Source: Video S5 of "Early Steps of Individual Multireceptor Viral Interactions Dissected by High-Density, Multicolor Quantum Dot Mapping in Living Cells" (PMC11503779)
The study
The authors label three membrane components of living human immature dendritic cells (derived from blood monocytes of healthy donors) with quantum dots at high density, locate single dots in every camera frame, and build maps of where each protein has been over time. They use these maps to study early virus-receptor interactions.

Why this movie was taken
It is a three-colour example of the mapping method; no virus-like particles are shown. Yellow is DC-SIGN (QD655), magenta is CD44 (QD705), both labelled through single-chain antibodies; cyan is added recombinant human galectin-9 (QD605). The raw data are TIRF videos of the cell membrane at 30 Hz. What is shown is not raw fluorescence: each frame plots the localizations accumulated in a 2 s window, with the window limits printed at the top. Windows run from 0.03-2.01 s to 29.67-31.65 s, and consecutive windows overlap. Single panel, scale bar 10 µm.

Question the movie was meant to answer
How are the localizations of the three proteins distributed over the membrane, relative to one another, and how does this change with time?

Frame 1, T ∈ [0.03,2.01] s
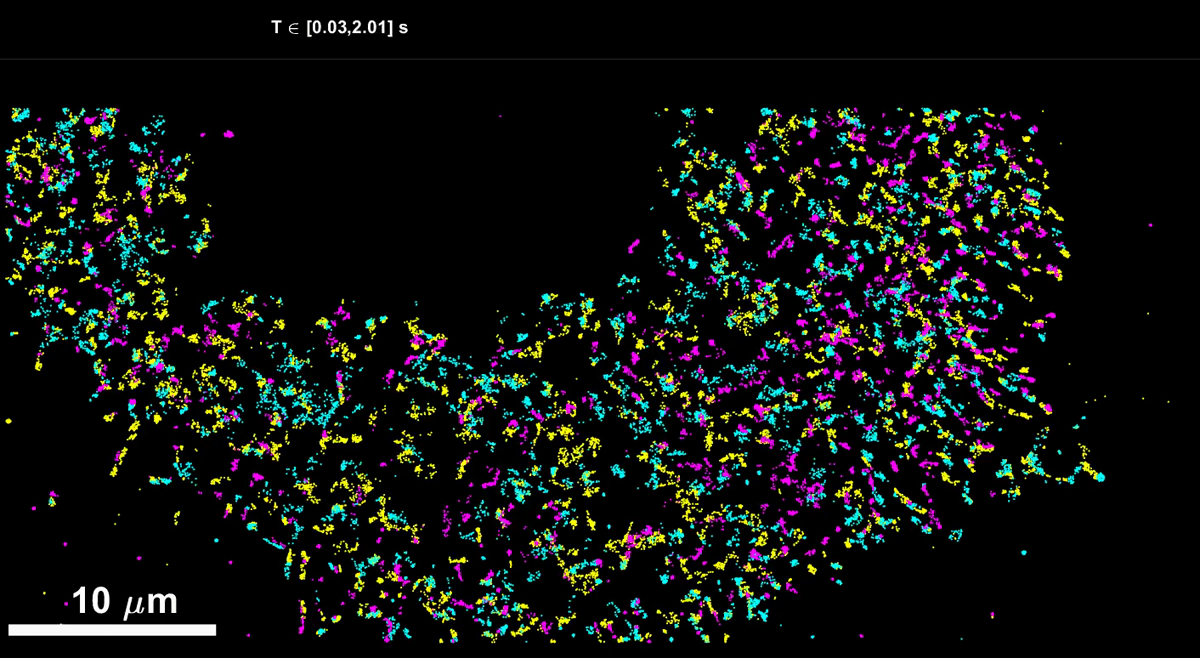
The system is the glass-facing plasma membrane of a living immature dendritic cell, a sentinel that captures pathogens. DC-SIGN is a lectin that binds mannose- and fucose-rich glycans, including those on viral envelopes. CD44 binds hyaluronan and can couple to cortical actin through ERM proteins and ankyrin. Galectin-9, added here, has two sugar-binding domains, so it can crosslink surface glycoproteins; in dendritic cells it is known to interact with CD44 and organize it (PMC12456409). The movie asks how the three share the membrane, and for how long, before any virus arrives.

In this first 2 s, all three populate the same broad, crescent-shaped area, cut off by the camera field, mostly as interspersed neighbouring patches with only local overlap. Each quantum dot retraces a small area: tight clumps imply confinement, while looser sprays, common for galectin-9 and DC-SIGN, imply wider exploration. CD44 patches are often compact and abundant in the lobe with the fanned margin. There, tracks of all three lengthen and point toward the edge, probably because actin bundles or narrow membrane folds channel diffusion. DC-SIGN and galectin-9 also share a curved patch about 2 µm across, perhaps a membrane fold or pit.

The empty centre of the crescent is probably the cell body rather than bare glass: in raw recordings of a similarly labelled cell from the same study, that region is too bright to resolve dots. Smaller gaps, one about 2 µm wide just inside the concave edge, may be lifted or unsampled membrane. Proximity alone does not demonstrate binding.

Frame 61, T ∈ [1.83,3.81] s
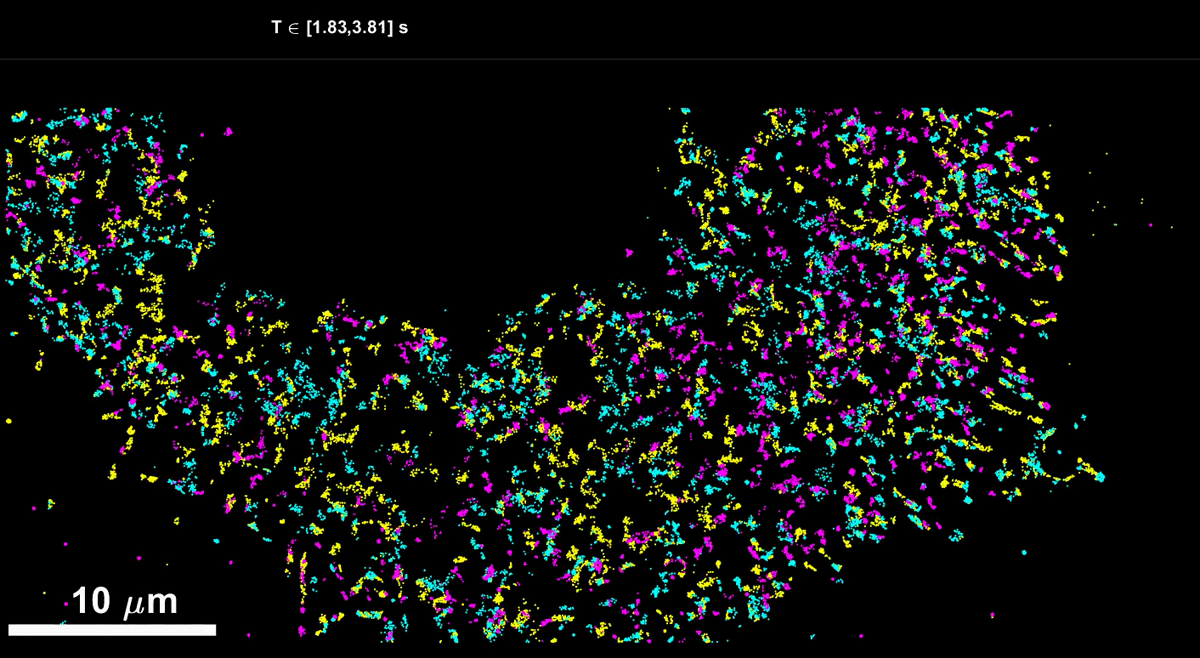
Individual molecules are reshuffling within a dendritic cell footprint that stays put, although most sites remain in use. These windows share only 0.18 s of data, yet the adhesion area keeps its outline while some interior DC-SIGN, galectin-9 and CD44 patches shift or are replaced. About 60 to 70% of the occupied interior is occupied again by the same species 2 s later, CD44 most of all, against the 20 to 30% expected by chance. Lateral diffusion with local confinement best explains this, although blinking dots can also erase or restore patches.

The curved DC-SIGN/galectin-9 patch loosens and largely loses its shape, so my fold or pit now looks less likely than mobile molecules briefly crossing the same area. In the left arm, DC-SIGN fills an elongated patch about 2 to 3 µm long that was sparse before, showing that some receptors, or small groups, explore widely within seconds.

The fanned margin is steadier, with nearly 80% occupied again: its edge-directed tracks largely keep their positions and orientation, consistent with a longer-lived constraint, perhaps cortical actin or membrane shape. Two gaps about 2 µm wide, one in the central region and one just inside the concave edge, also persist, possibly membrane lifted off the glass. The three species remain mostly interspersed, with no visible large-scale co-clustering.

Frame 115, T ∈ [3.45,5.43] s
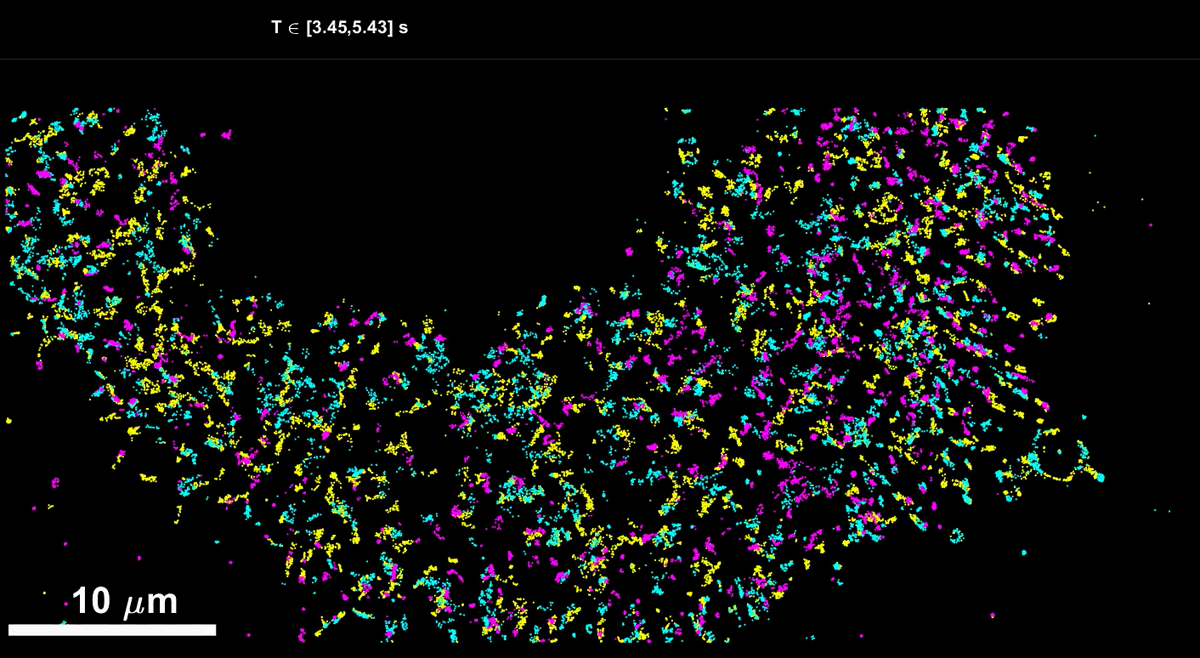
The dendritic cell keeps the same footprint while its receptors go on exploring it, and some areas of membrane now look more permissive than others. In the middle of the crescent, galectin-9 and DC-SIGN scatter loosely through a shared area about 4 µm wide. Galectin-9 was already spread there in the previous window, so this spot probably allows fast diffusion. The mixing could reflect galectin-9 bridging glycans, but simple co-exploration explains it equally well.

CD44 is not uniformly confined: low in the fanned lobe, its localizations spread into a loose patch about 3 µm across, while many other CD44 clumps stay compact. One pool may be tethered to the cortex and another free.

At the lobe's outer corner, DC-SIGN and galectin-9 again trace an open loop, 2 to 3 µm wide. They marked it in the first window, but its outer flank was empty in the second. DC-SIGN lined that flank then and galectin-9 lines it now, so different molecules probably follow the rim of one thin protrusion. The neighbouring edge-directed tracks largely persist, supporting a lasting constraint there.

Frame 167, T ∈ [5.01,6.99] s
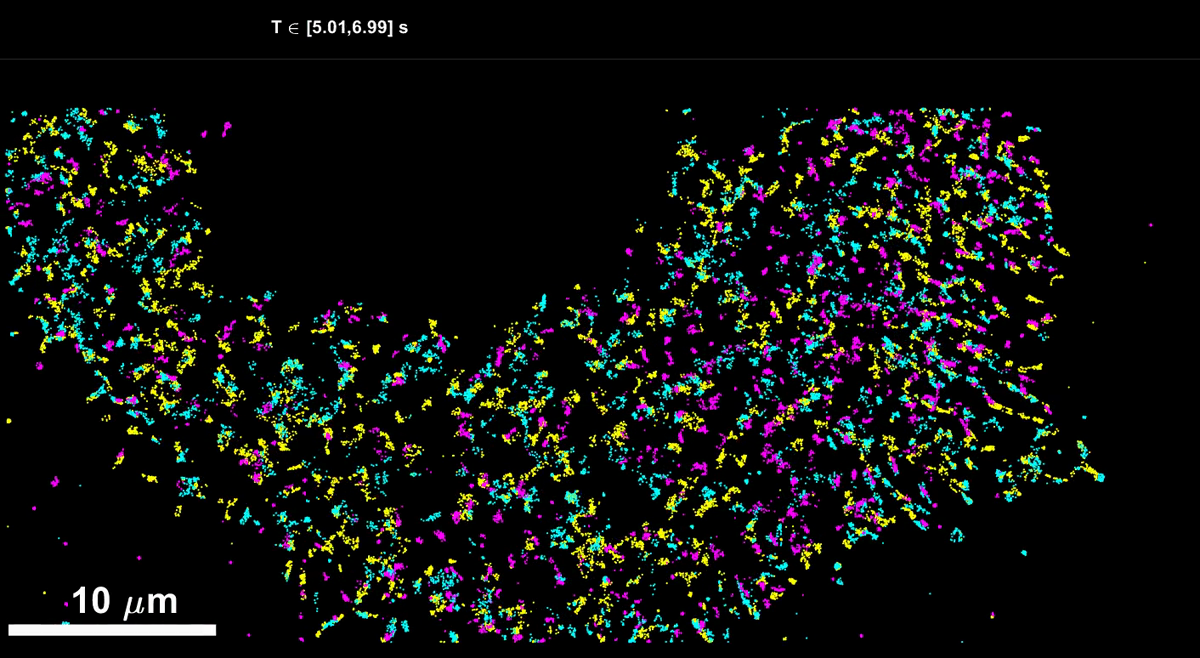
Receptor encounters in the dendritic cell are turning over within seconds, while the adhesion area they move through stays put. In the middle of the crescent, the roughly 4 µm zone that galectin-9 and DC-SIGN shared has lost about a third of its galectin-9, while DC-SIGN falls only slightly. This mildly weakens my idea of a lasting permissive spot and of a stable galectin-9 lattice there, although dot blinking could contribute. A similar mixed patch toward the left arm does persist.

Low in the fanned lobe, the loose CD44 patch has given way to smaller, more compact clumps. Mobile CD44 may have dispersed or been transiently trapped. The outer-corner loop thins along its lower side, but its outer flank and the segment to its tip are still traced, so the protrusion persists. The galectin-9 signal at the very tip has not moved since the first window; it is probably an immobile dot and says nothing about new visitors.

Edge-directed tracks at the fanned margin still persist. Isolated dots outside the cell, probably stuck to glass, hold position, so stage drift does not explain the reshuffling.

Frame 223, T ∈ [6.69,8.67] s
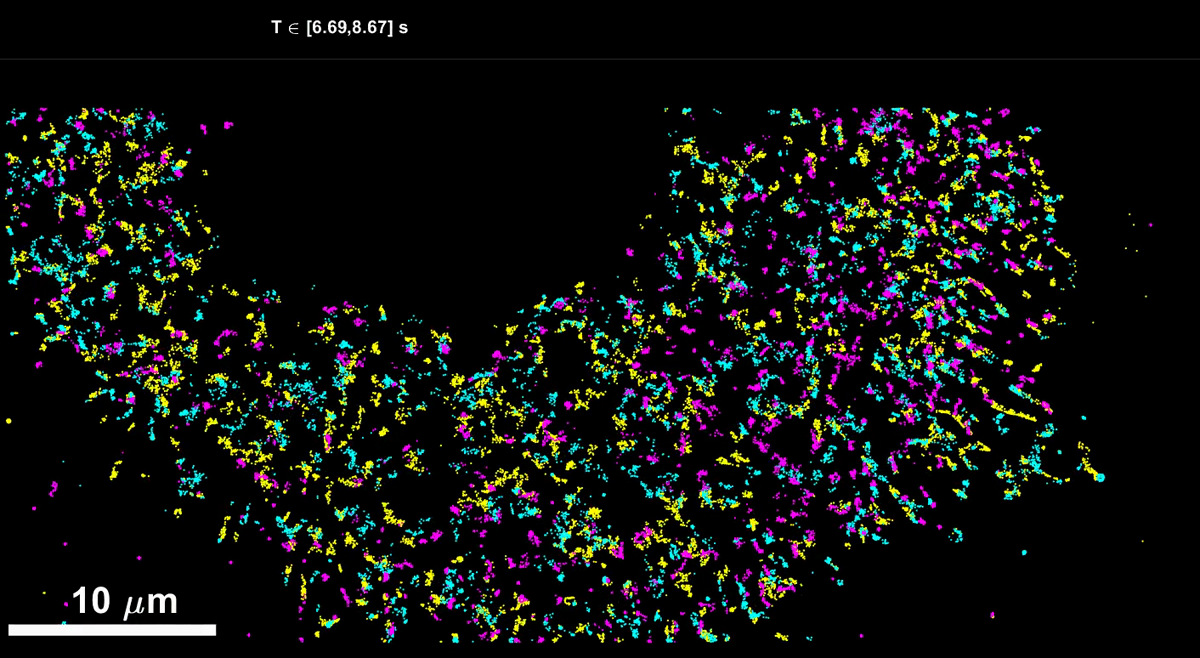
The dendritic cell's receptors keep redistributing around a patch of membrane, about 2 µm wide and just inside the crescent's concave edge, that none of them has entered since the first window. DC-SIGN and galectin-9 now border most of this gap, with some CD44 nearby, so its outline becomes plainer. The core has stayed empty through several windows that share no data, while its neighbours changed, so chance sampling by a few dots is an unlikely explanation. The membrane may be lifted locally out of the TIRF field or be inaccessible to these molecules.

Low in the central region, DC-SIGN and galectin-9 continue to share a patch about 2 µm across while its internal pattern changes. Some local mixing therefore outlasts the turnover seen elsewhere, through shared confinement or possibly galectin-9 bridging; the map cannot separate these.

At the fanned margin, several edge-directed DC-SIGN tracks persist although others thin out, so the directional constraint appears to outlast individual tracks.

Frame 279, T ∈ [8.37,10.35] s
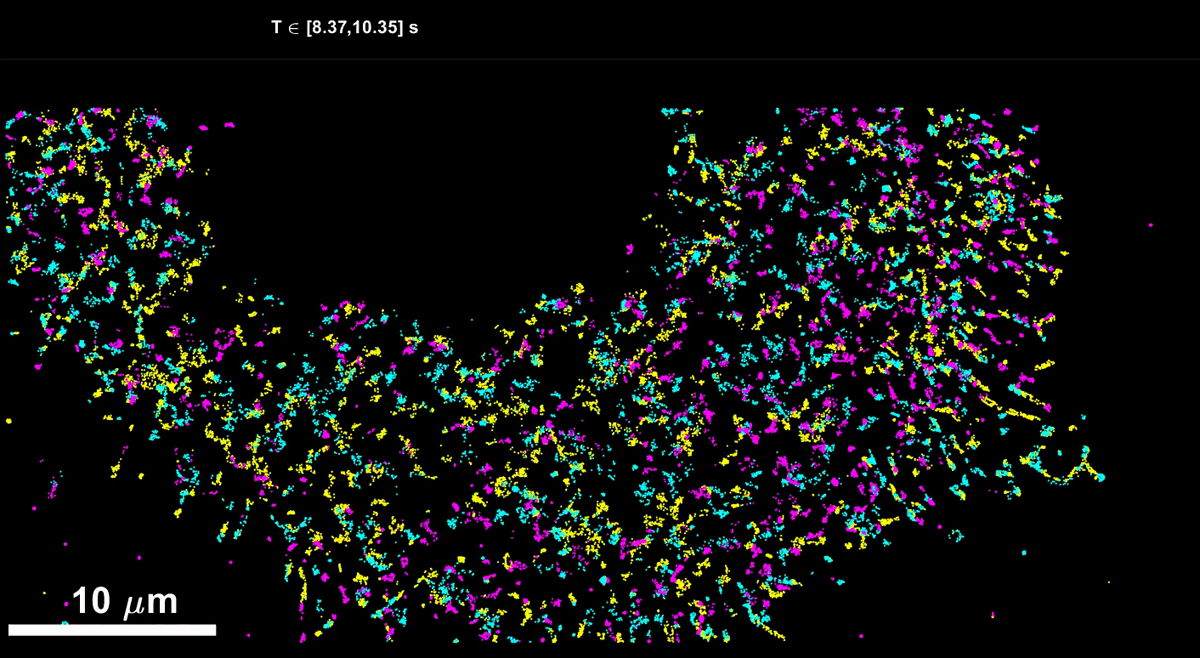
The dendritic cell's outer-corner protrusion is being explored more fully. DC-SIGN and galectin-9 extend a partly covered path into an almost continuous curve, about 3 µm across, early in this interval, and it lasts to the end. Because it follows the line of the earlier loop, it supports a thin protrusion whose shape stays while the labelled molecules tracing it change. Edge-directed tracks of DC-SIGN and CD44 also persist along the neighbouring margin.

The unvisited patch inside the concave edge survives into an almost independent window at about 2 µm wide, even as DC-SIGN and galectin-9 crowd its side nearest the fanned lobe. That nothing enters it under this traffic favours a local barrier or lifted membrane over chance.

In the fanned lobe, galectin-9 holds a loose patch, 1.5 to 2 µm wide, near the outer edge. It is about three times denser than usual for galectin-9 and was already there in the previous window; more DC-SIGN now joins it. Confinement or glycan bridging could hold it, but the three species remain broadly interspersed.

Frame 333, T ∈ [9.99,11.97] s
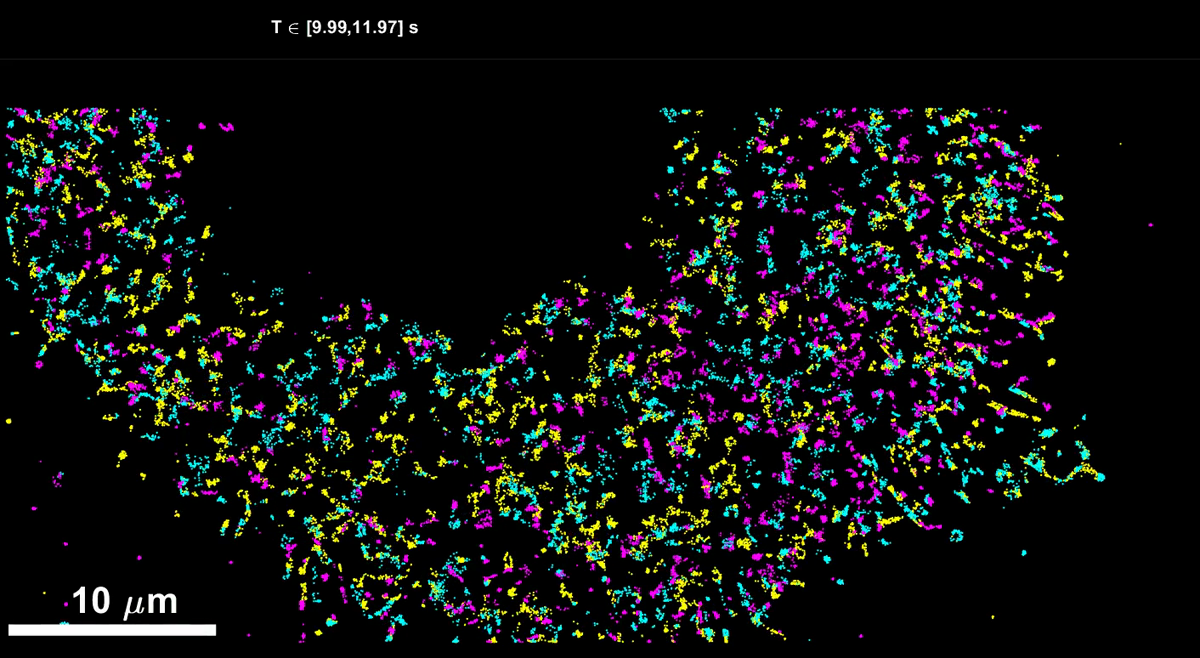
The dendritic cell keeps some membrane sites in use even as the molecules visiting them change. In the fanned lobe, the galectin-9-rich patch near the outer edge, now with DC-SIGN, survives into another window sharing only 0.36 s with the last, while its internal pattern shifts. It has now outlasted several nearly independent windows, which favours local confinement over a brief crossing, though galectin-9 bridging of glycans remains only one possible cause. Deeper in the lobe, a DC-SIGN patch about 2 µm wide beside CD44 lasts through the first half of the interval, then thins, so mixing is not equally durable everywhere.

The unvisited patch inside the concave edge also remains open. Galectin-9 on its lobe-facing side largely gives way to a narrow DC-SIGN strip almost 3 µm long, further supporting a local barrier or lifted membrane.

At the margin, the outer-corner path and a roughly 3 µm edge-directed DC-SIGN track both persist, consistent with thin protrusions or folds guiding diffusion for seconds.

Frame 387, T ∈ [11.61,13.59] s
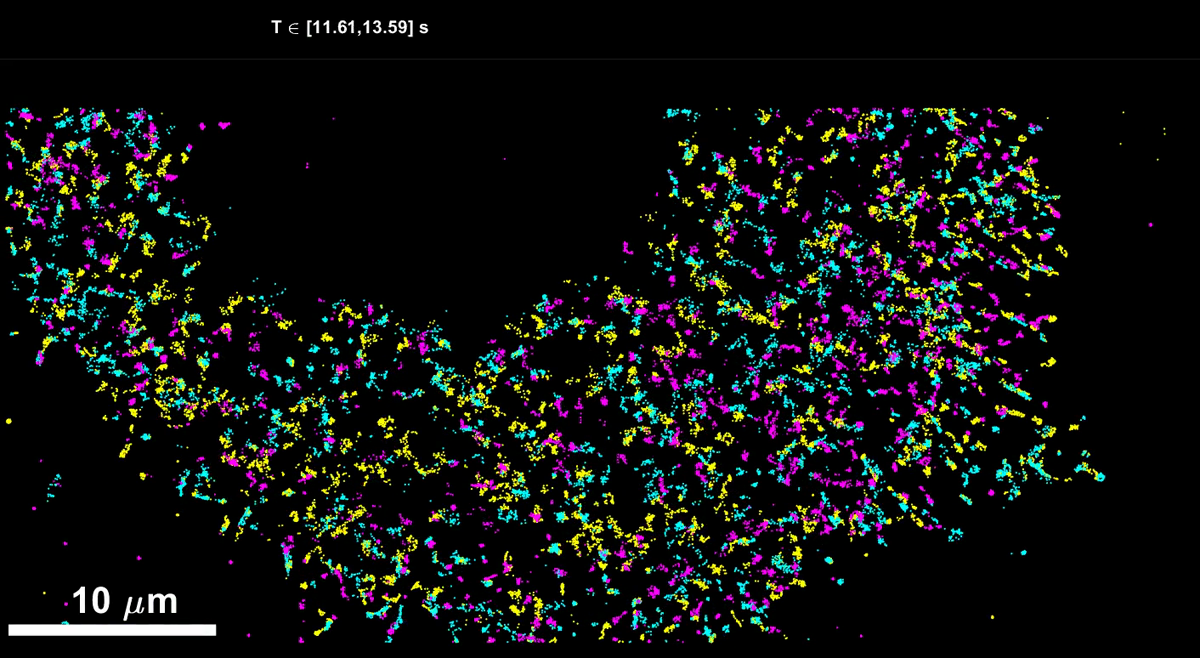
The dendritic cell's membrane keeps its unvisited patch inside the concave edge even after the molecules marking one border leave. The nearly 3 µm DC-SIGN strip on the lobe-facing side holds for most of the interval, then breaks up from its upper part, leaving a short DC-SIGN/galectin-9 remnant. Because the gap outlives this border, the strip itself was probably a passing track rather than the barrier; lifted membrane or an underlying cortical obstacle remains plausible.

Low in the central region, DC-SIGN spreads into a loose network about 4 µm wide, with relatively little galectin-9 inside it. DC-SIGN can therefore share a territory without matching galectin-9 density, which argues against bridging as the main cause there. Low in the fanned lobe, CD44 traces elongated paths, suggesting that some of it is mobile but channelled.

The outer-corner path falls from about three quarters traced to less than half, while several edge-directed DC-SIGN tracks beside it persist, so sampling of the protrusion probably changes faster than its shape. Only the immobile galectin-9 spot at its tip is unaffected.

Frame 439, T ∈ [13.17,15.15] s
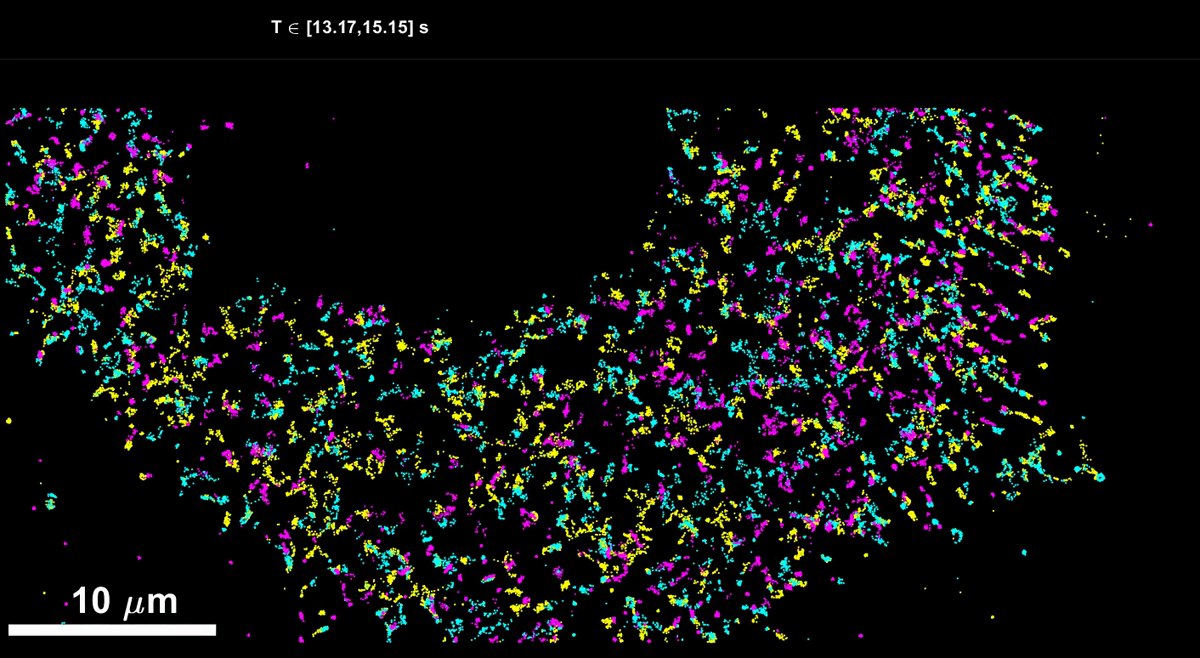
Galectin-9 is now sampling a long, narrow route through the middle of the fanned lobe, a zone where it was already dense. Localizations that were loosely strung along the same line close up into a crosswise band almost 4 µm long, with roughly 30% more galectin-9 on it. The band is clear by midway and lasts to the end. One fast dot or several passing along the same corridor could trace it, so it may mark a membrane fold or a cortical channel. Less DC-SIGN or CD44 lies along it, so crosslinking of either is not needed to explain it.

Other routes lapse: the elongated CD44 paths low in the lobe break into shorter clumps, and a DC-SIGN strip near its inner side thins and then disappears. These channels probably operate transiently, or are simply sampled intermittently.

Low in the central region, DC-SIGN keeps its loose network, with CD44 clumps inside it. The unvisited patch inside the concave edge, the edge-directed tracks and parts of the outer-corner path also persist, so local constraints outlast individual visits.

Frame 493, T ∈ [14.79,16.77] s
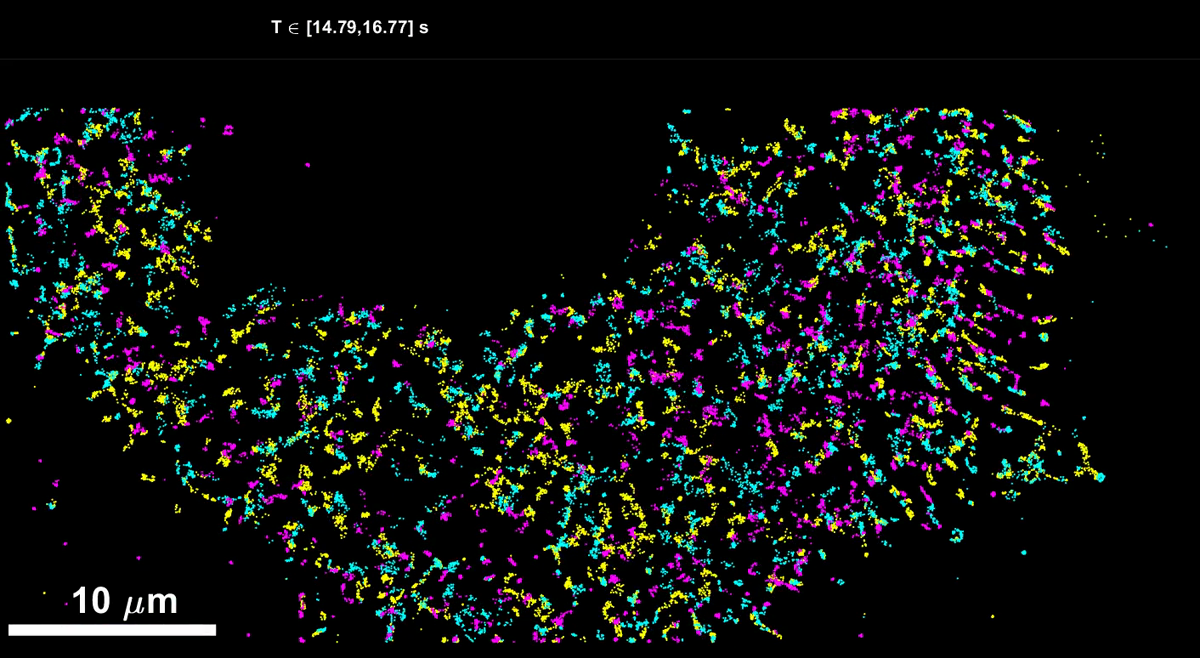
DC-SIGN withdraws from the middle of the dendritic cell's central region, from an area about 3.5 by 5 µm that was already sparse. Its localizations there fall to about 40% of the previous window, while membrane on either side stays full. Blinking is an unlikely sole cause, because many dots would have to go dark in one place; the membrane may be lifting, or DC-SIGN may have diffused away without replacement.

In the fanned lobe, galectin-9's nearly 4 µm band holds for the first half of the interval, then breaks into scattered patches. Galectin-9 stays as dense along that line as before, so the band was probably a passing alignment within a favoured zone, not a corridor. Lower in the lobe, galectin-9 draws into a loose patch 2 to 3 µm wide by midway. Little DC-SIGN or CD44 fills it, so this patch needs no bridging between them.

DC-SIGN lines the lower border of the unvisited patch inside the concave edge with a strip about 3 µm long, while the gap stays open. Low in the central region, its network resolves into elongated strands with galectin-9 beside some of them. At the outer corner, DC-SIGN again traces clear straight segments, supporting a protrusion that persists between visits.

